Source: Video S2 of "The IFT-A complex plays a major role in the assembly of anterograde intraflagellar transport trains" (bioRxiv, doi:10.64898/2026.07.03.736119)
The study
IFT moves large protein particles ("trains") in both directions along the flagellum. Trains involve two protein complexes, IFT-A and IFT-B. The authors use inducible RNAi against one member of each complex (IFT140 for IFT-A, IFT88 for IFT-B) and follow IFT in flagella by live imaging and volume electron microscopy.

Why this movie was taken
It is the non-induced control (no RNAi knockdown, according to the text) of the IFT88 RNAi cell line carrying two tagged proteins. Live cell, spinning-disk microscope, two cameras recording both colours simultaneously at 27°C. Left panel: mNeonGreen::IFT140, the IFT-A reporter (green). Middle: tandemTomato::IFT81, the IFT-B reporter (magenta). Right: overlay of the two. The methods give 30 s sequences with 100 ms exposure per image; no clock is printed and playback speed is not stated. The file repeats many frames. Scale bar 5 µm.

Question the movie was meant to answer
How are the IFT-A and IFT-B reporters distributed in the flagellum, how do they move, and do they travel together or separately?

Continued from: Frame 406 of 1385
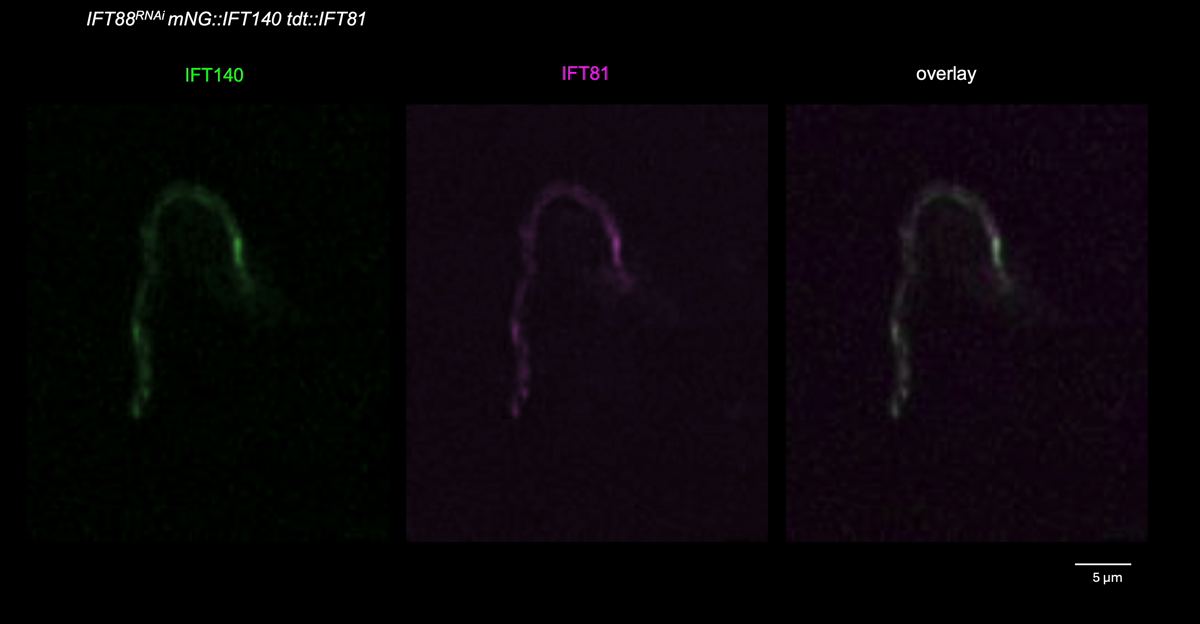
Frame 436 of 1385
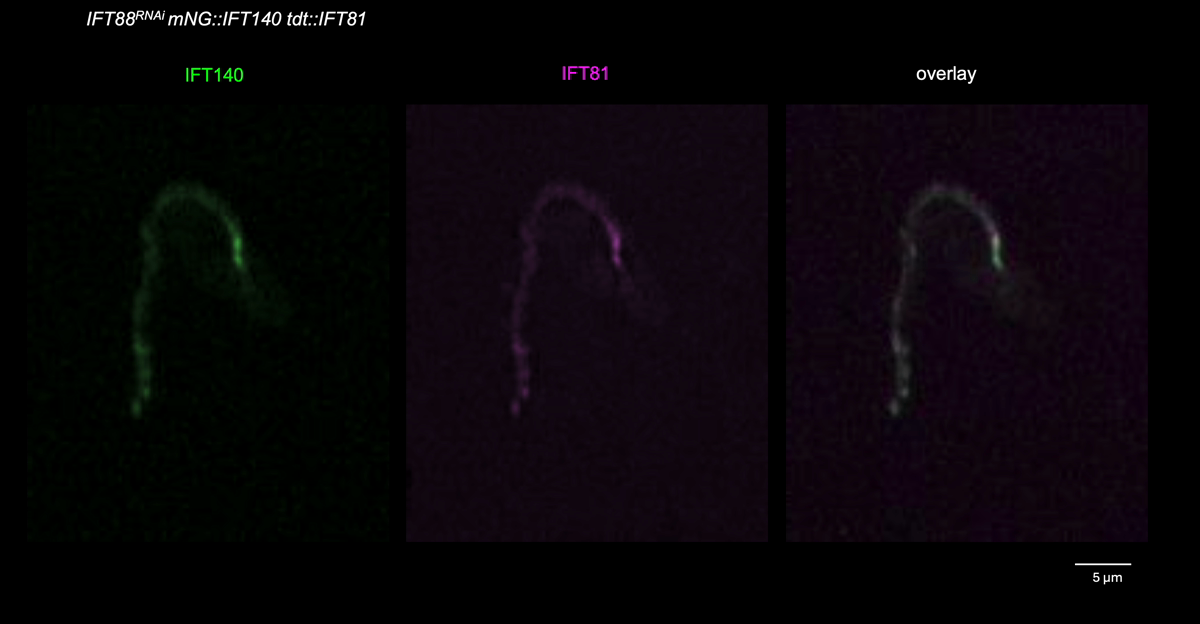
The flagellum receives the cluster that left its base and moves its distal train on toward the tip. The cluster crosses the rest of the gap and reaches the near end of the bright bar, leaving the spot at the presumed base at less than half its earlier brightness in both reporters. The bar then brightens slightly, as expected if it takes up that material. The faded spot is therefore real emptying, with little need to invoke focus, and it marks the base as a supply site for trains.

On the straight half, the outbound bead advances almost another 2 µm at a steady pace and reaches the region about 5 µm from the terminal spot, at the start of the row of small beads leading to the tip. IFT140 and IFT81 move together, as expected if one train carries both complexes. It spreads a little as it meets other material there.

The tip spot does not brighten, so delivery to the very end is not yet seen, and no bead moves back toward the base.

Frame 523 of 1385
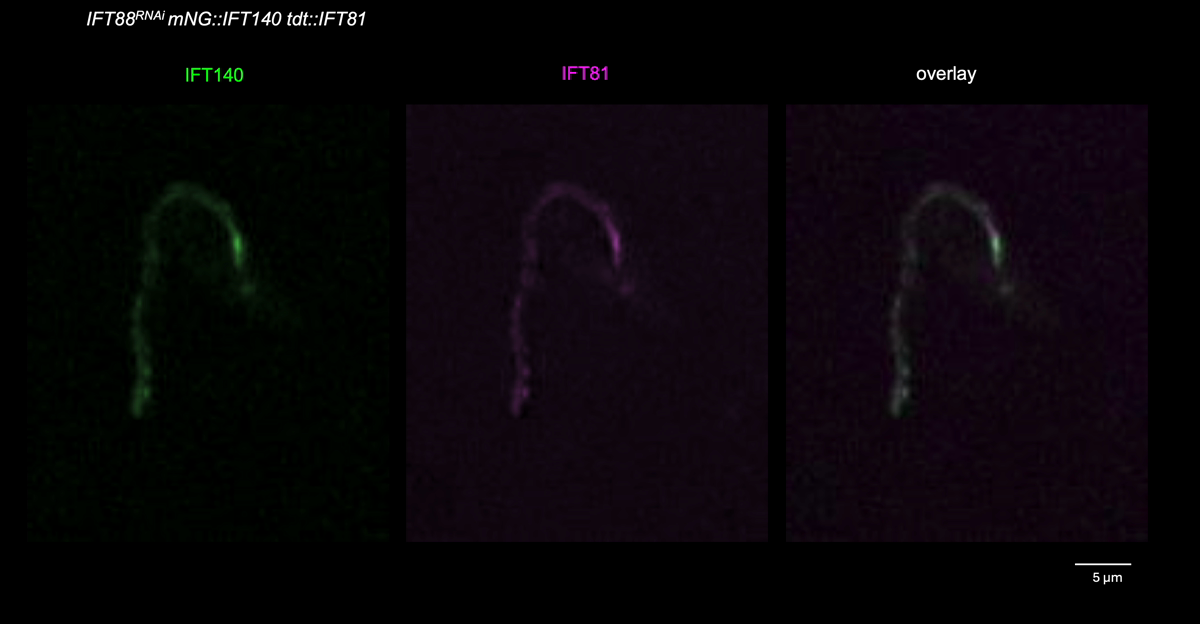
The flagellum delivers its outbound train to the tip region, past material parked on the same stretch. About 5 µm from the terminal spot two lines of signal can be told apart, roughly 0.6 µm apart. A bead on one line stays put, while the outbound train on the other passes it, runs on and merges with the signal in the last 2 µm. The lines could be trains near the two doublet sets used in this species, although the spacing looks wide for one axoneme; a twist of the flagellum is possible. IFT140 and IFT81 mark both the parked bead and the moving train. The parked bead itself starts outward in the second half, so the region behind it clears and the last few micrometres become almost continuous.

The spot at the presumed base refills in both reporters, about halfway to its earlier level. Late on, a faint patch in both reporters appears just beyond the bar and shifts outward, perhaps another train leaving it. The bar stays bright and tapered.

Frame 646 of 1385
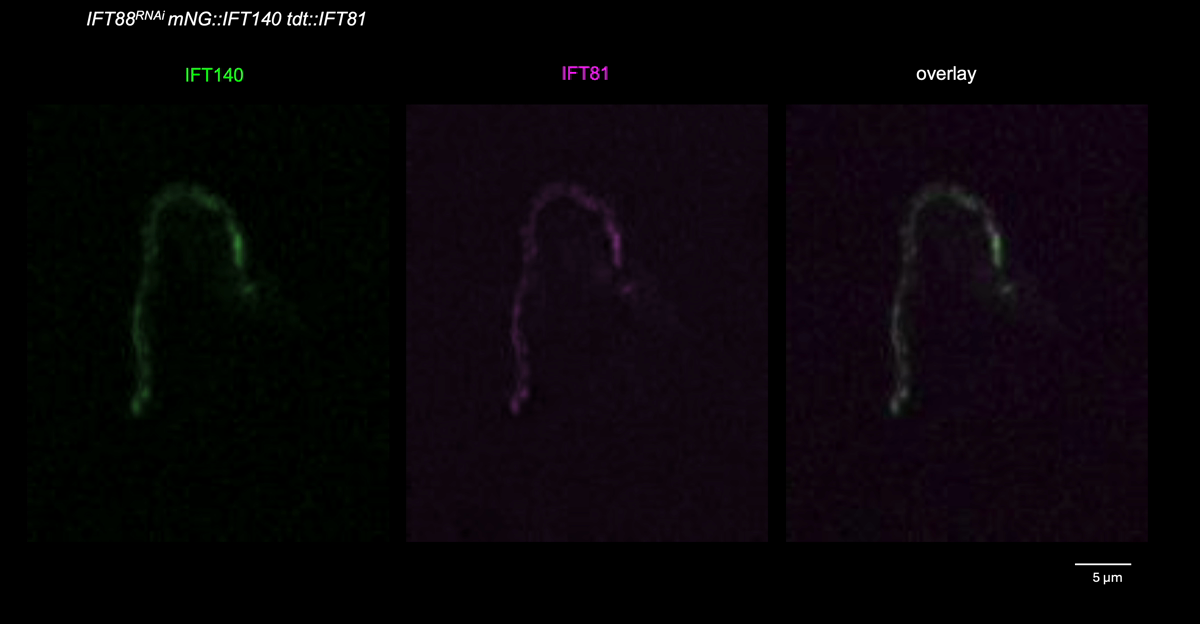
The flagellum passes parked IFT material step by step toward its tip. The bead that left the 5 µm site settles about 3 µm from the terminal spot and holds there for much of the interval. It then fades while the bead about 1.5 µm from the terminal spot brightens, so it probably moved on outward instead of starting back. IFT140 and IFT81 share both steps, as expected if IFT-A and IFT-B stay in the same trains. By the end a brighter stretch lies roughly 5 to 9 µm from the tip, with patches inside it that creep outward, probably new outbound trains. No return movement can be followed here, so the thinning of the terminal patch is not evidence for it.

The faint patch beyond the bar moves out along the arch by a micrometre or two, then stops in both reporters. The bar persists but loses some signal, IFT81 more than IFT140. The spot at the presumed base goes on recovering.

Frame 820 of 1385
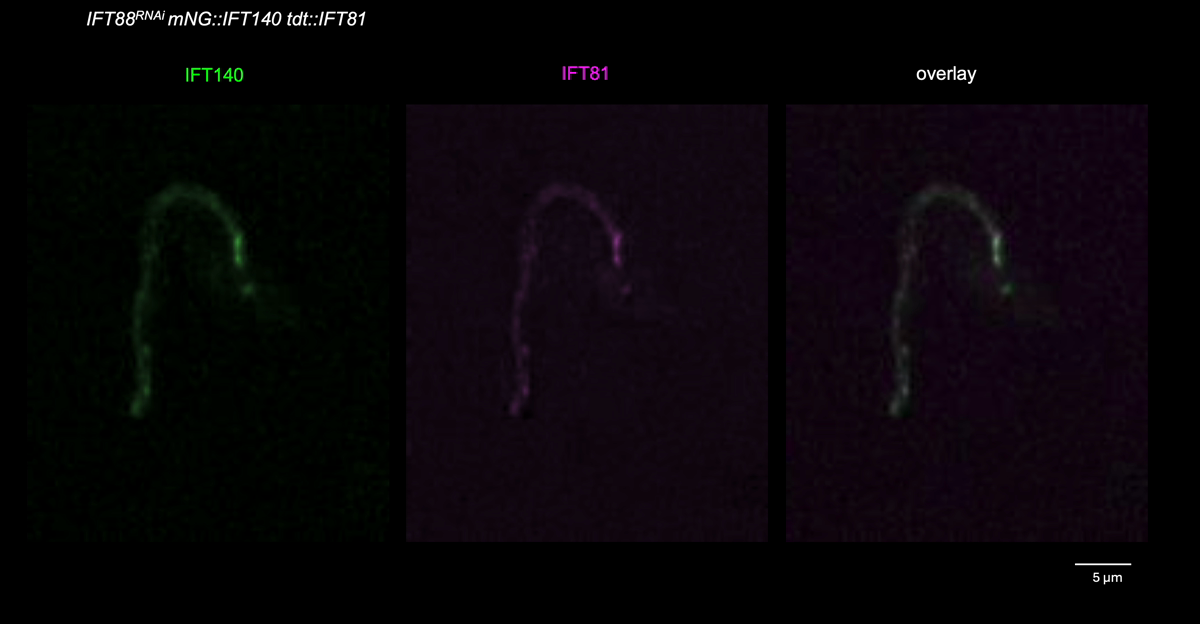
The flagellum now sends material back from its distal half, the first return run that can be followed. The bright stretch 5 to 9 µm from the tip breaks up early as a faint bead leaves it, passes the distal bend and climbs the arch toward the base. IFT140 and IFT81 make the run together over about 10 µm. It covers ground a little over twice as fast as the earlier outbound train, consistent with dynein-driven return, which is faster than outward transport in this species (PMC4003483). Shared movement in this direction shows that IFT-A and IFT-B stay together on the way back too. The bead is lost near the top of the arch, so its arrival at the base is not seen.

A bead about 5 µm from the terminal spot becomes distinct in the second half and holds its place, as material parked there before did. Slower patches beside it creep outward.

The distal flagellum ends dimmer in both reporters, perhaps partly through bleaching. The bar persists, and the base spot stays visible, ending richer in IFT140, a difference too brief to interpret.

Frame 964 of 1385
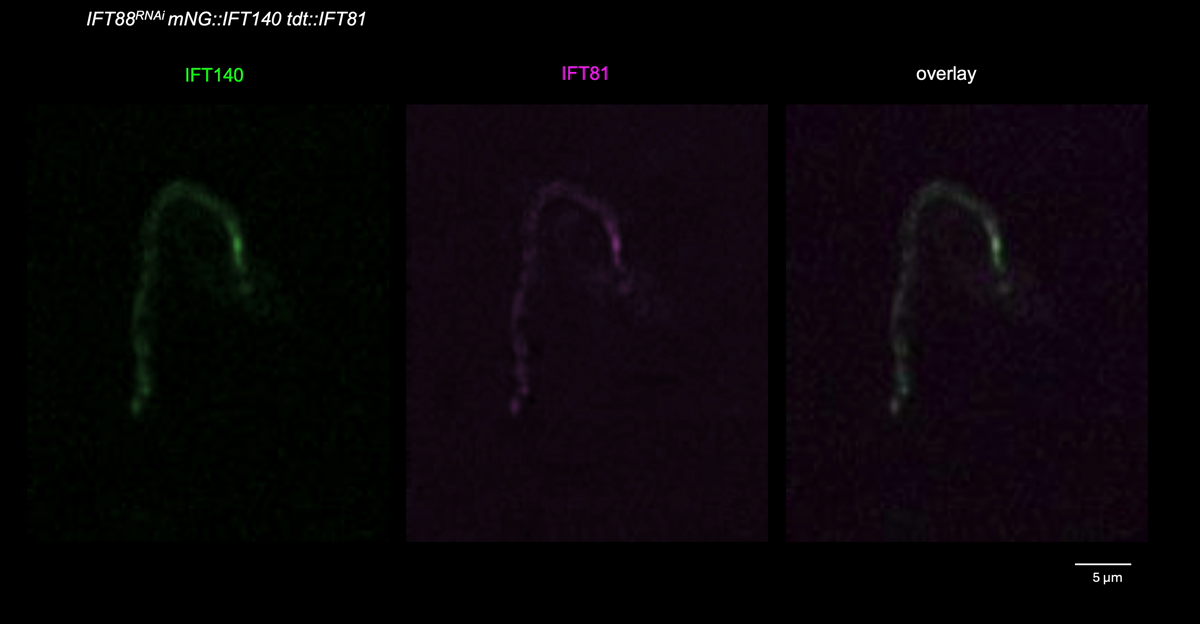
The flagellum moves a parked train on toward its tip and then parks another at the same site. The bead about 5 µm from the terminal spot is lost early; signal brightens next about 4 µm away and the bead about 1.5 µm from the terminal spot peaks at the same time, as outward movement predicts. A bead then reforms near 5 µm and holds through most of the second half before it blurs. Its return to one place, while trains elsewhere move, suggests trains stop there often, although a local difference in how the flagellum lies in focus could contribute.

The spot at the presumed base loses about a third of its signal in both reporters as the gap toward the bar gains, so another small cluster probably leaves the base. The brief IFT140 excess goes with it. On the arch, a faint bead in both reporters drifts outward about 2 µm, more slowly than the earlier outbound train. IFT140 and IFT81 mark all these features together. The bar persists as a tapered band at nearly constant brightness.

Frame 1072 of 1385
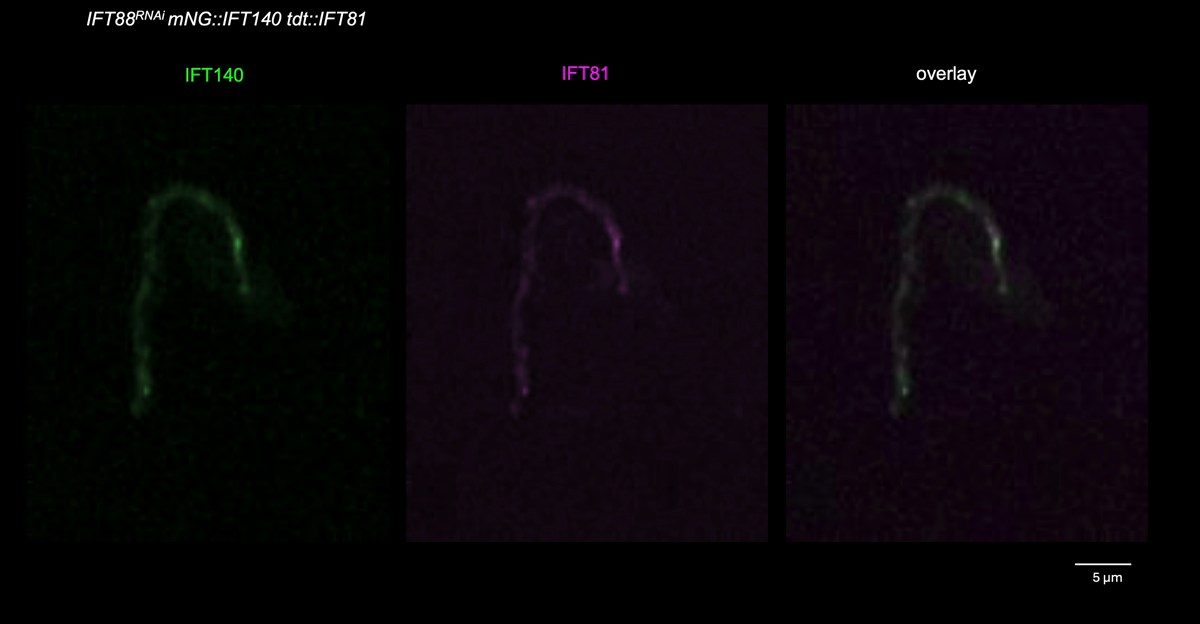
The flagellum loses IFT material from two places at once, the terminal spot and the proximal bar. The terminal spot weakens from about a third of the way through and stays dim, while the bead about 1.5 µm behind it becomes dominant in both reporters. Tip material may be starting back, but that bead holds its place, so a slight tilt of the tip out of focus would fit too. A faint patch in both reporters does shift a few micrometres toward the base late on, from about 9 to 11 µm behind the tip, probably part of a return run; it is too weak to trace to the tip. On the arch, another faint bead continues outward about 2 µm.

The bar loses over a tenth of its signal in both reporters in the second half, while IFT140 along the arch does not change. Bleaching should dim both alike, so material is probably leaving the bar, though local focus could contribute. At the end a thin stretch carrying both reporters joins the base spot to the bar, as when a cluster left the base earlier; the spot itself is still bright.

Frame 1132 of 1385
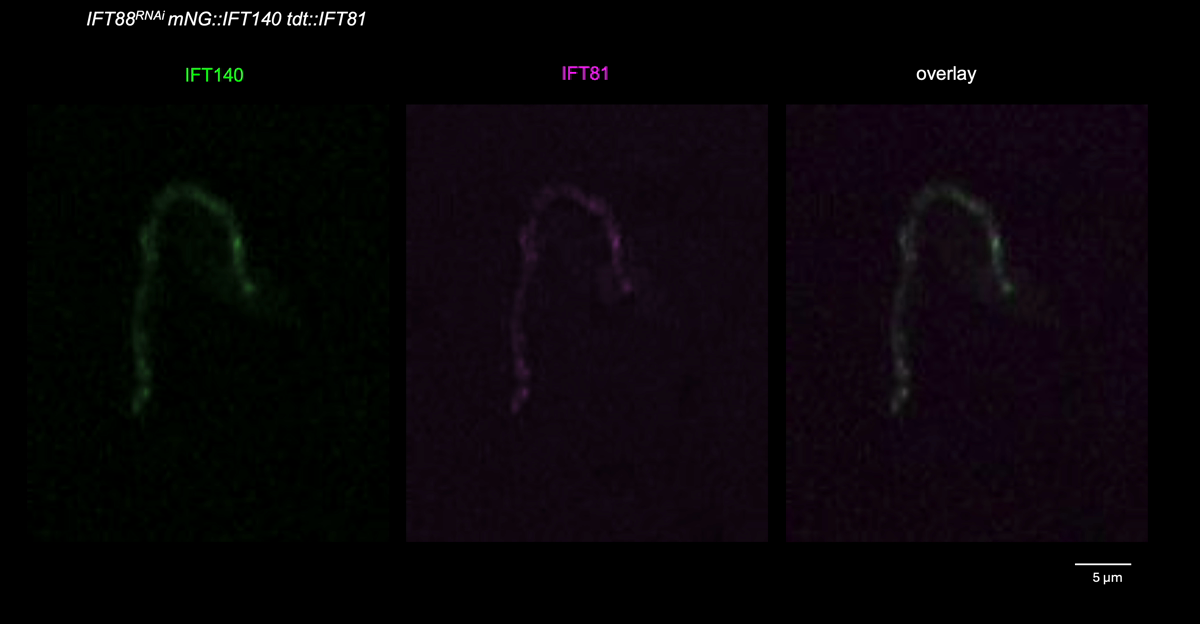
The flagellum keeps traffic moving in both directions while its proximal bar runs down. The faint patch that was shifting baseward on the straight half reaches the distal bend early on and is lost there. About 3 µm from the terminal spot, a bead in both reporters slides back slowly, roughly a micrometre; it is the slowest of the baseward shifts and could be material repositioning rather than a train. The terminal spot recovers only slightly, and the bead about 1.5 µm behind it scarcely moves.

In the second half, a patch carrying IFT140 and IFT81 emerges on the arch just short of the bend and shifts under a micrometre outward. An outbound train would fit, but the arch becomes more angular at the same time, so bending could contribute. The reporters move together in each case, favouring shared trains.

The gap between base spot and bar fills further in both reporters, so the base probably supplies the bar, which nevertheless goes on dimming to about half its starting level in IFT140, and somewhat below half in IFT81.

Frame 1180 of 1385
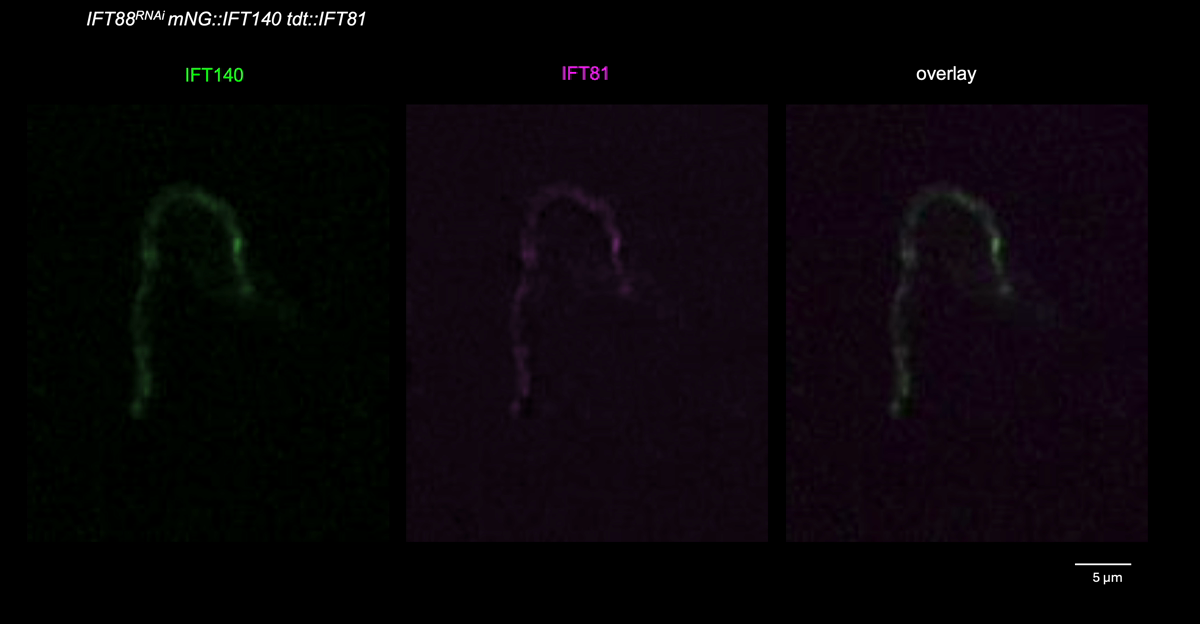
The flagellum moves its patch slowly into the distal bend while material near the tip rearranges. The two adjoining beads give way to one as the patch advances a little over a micrometre outward, carrying both IFT140 and IFT81. It is slower than the earlier outbound train and is slowing further as it reaches the bend, where that train also lingered. The arch returns to a rounder shape while the patch goes on advancing, so bending alone does not explain it.

Near the tip, the bead about 1.5 µm from the terminal spot weakens into a smoother stretch, and a bead in both reporters reappears near 5 µm, a site used before. The terminal spot remains, though weak in IFT81 at the end, a difference too small to show separation.

The proximal bar brightens and sharpens somewhat in both reporters, as expected if it took up material from the base, but it stays well below its early level. The spot at the presumed base remains, slightly dimmer.

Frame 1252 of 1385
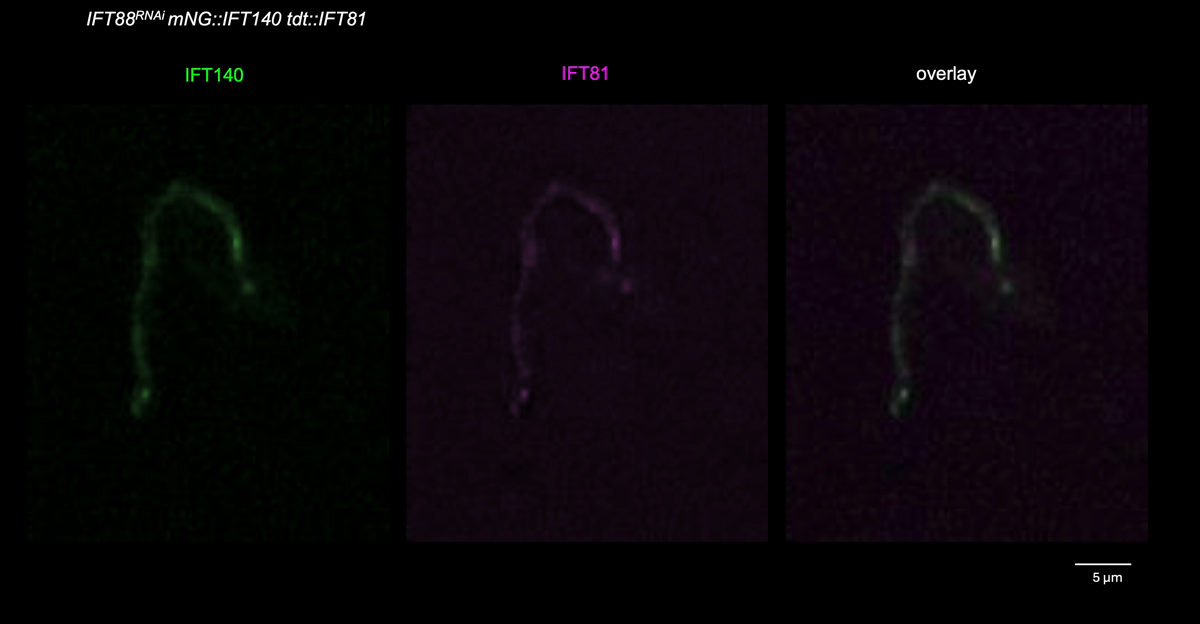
The flagellum parks its slow train at the distal bend and concentrates IFT material just behind its tip. The patch reaches the bend in the first part of the interval and then holds there in both reporters, joining a site where material has stopped before. Near the tip, the bead about 1.5 µm from the terminal spot strengthens, while the bead near 5 µm weakens in the second half and leaves a smoother band. It may have supplied the nearer bead, but nothing is seen crossing the gap. On the arch, a faint bead in both reporters moves outward, clearer on one edge of the flagellum, probably another slow outbound train.

IFT140 and IFT81 share these changes, again favouring shared trains. A patch about 7 µm from the tip brightens late and may be starting toward the base, too late to follow here.

The proximal bar persists at roughly half its early IFT140 level, and lower in IFT81, and the spot at the presumed base stays clear in both reporters.

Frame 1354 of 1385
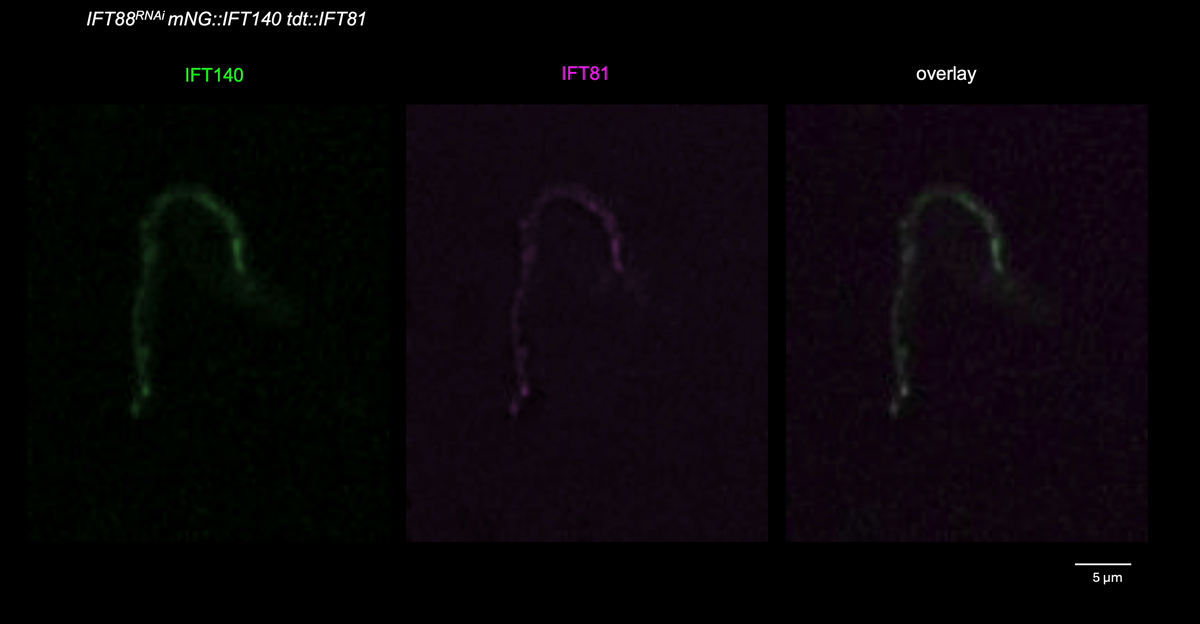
The flagellum empties its base spot again while a bead returns about 5 µm from the terminal spot. The spot at the presumed base loses about half its signal in both reporters late on, as brightness passes in order through the gap and reaches the near end of the bar. This repeats the earlier departure from the base, so a focus change is an unlikely cause. The bar gains a little at the end but is left with about half its early IFT140 and a third of its IFT81. IFT140 on the arch is nearly unchanged, so bleaching alone does not explain the loss from the bar; IFT81 has dimmed everywhere.

The bead near 5 µm emerges from the smooth band and holds its place, clearest in IFT140. Its repeated return strengthens the case for a place where trains stop. Early on, a faint patch about 7 µm from the tip shifts a micrometre or two toward the base in both reporters, a possible return run. A weak patch leaves the distal bend slowly outward. The bead about 1.5 µm from the terminal spot holds position. IFT140 and IFT81 show no independent movement.

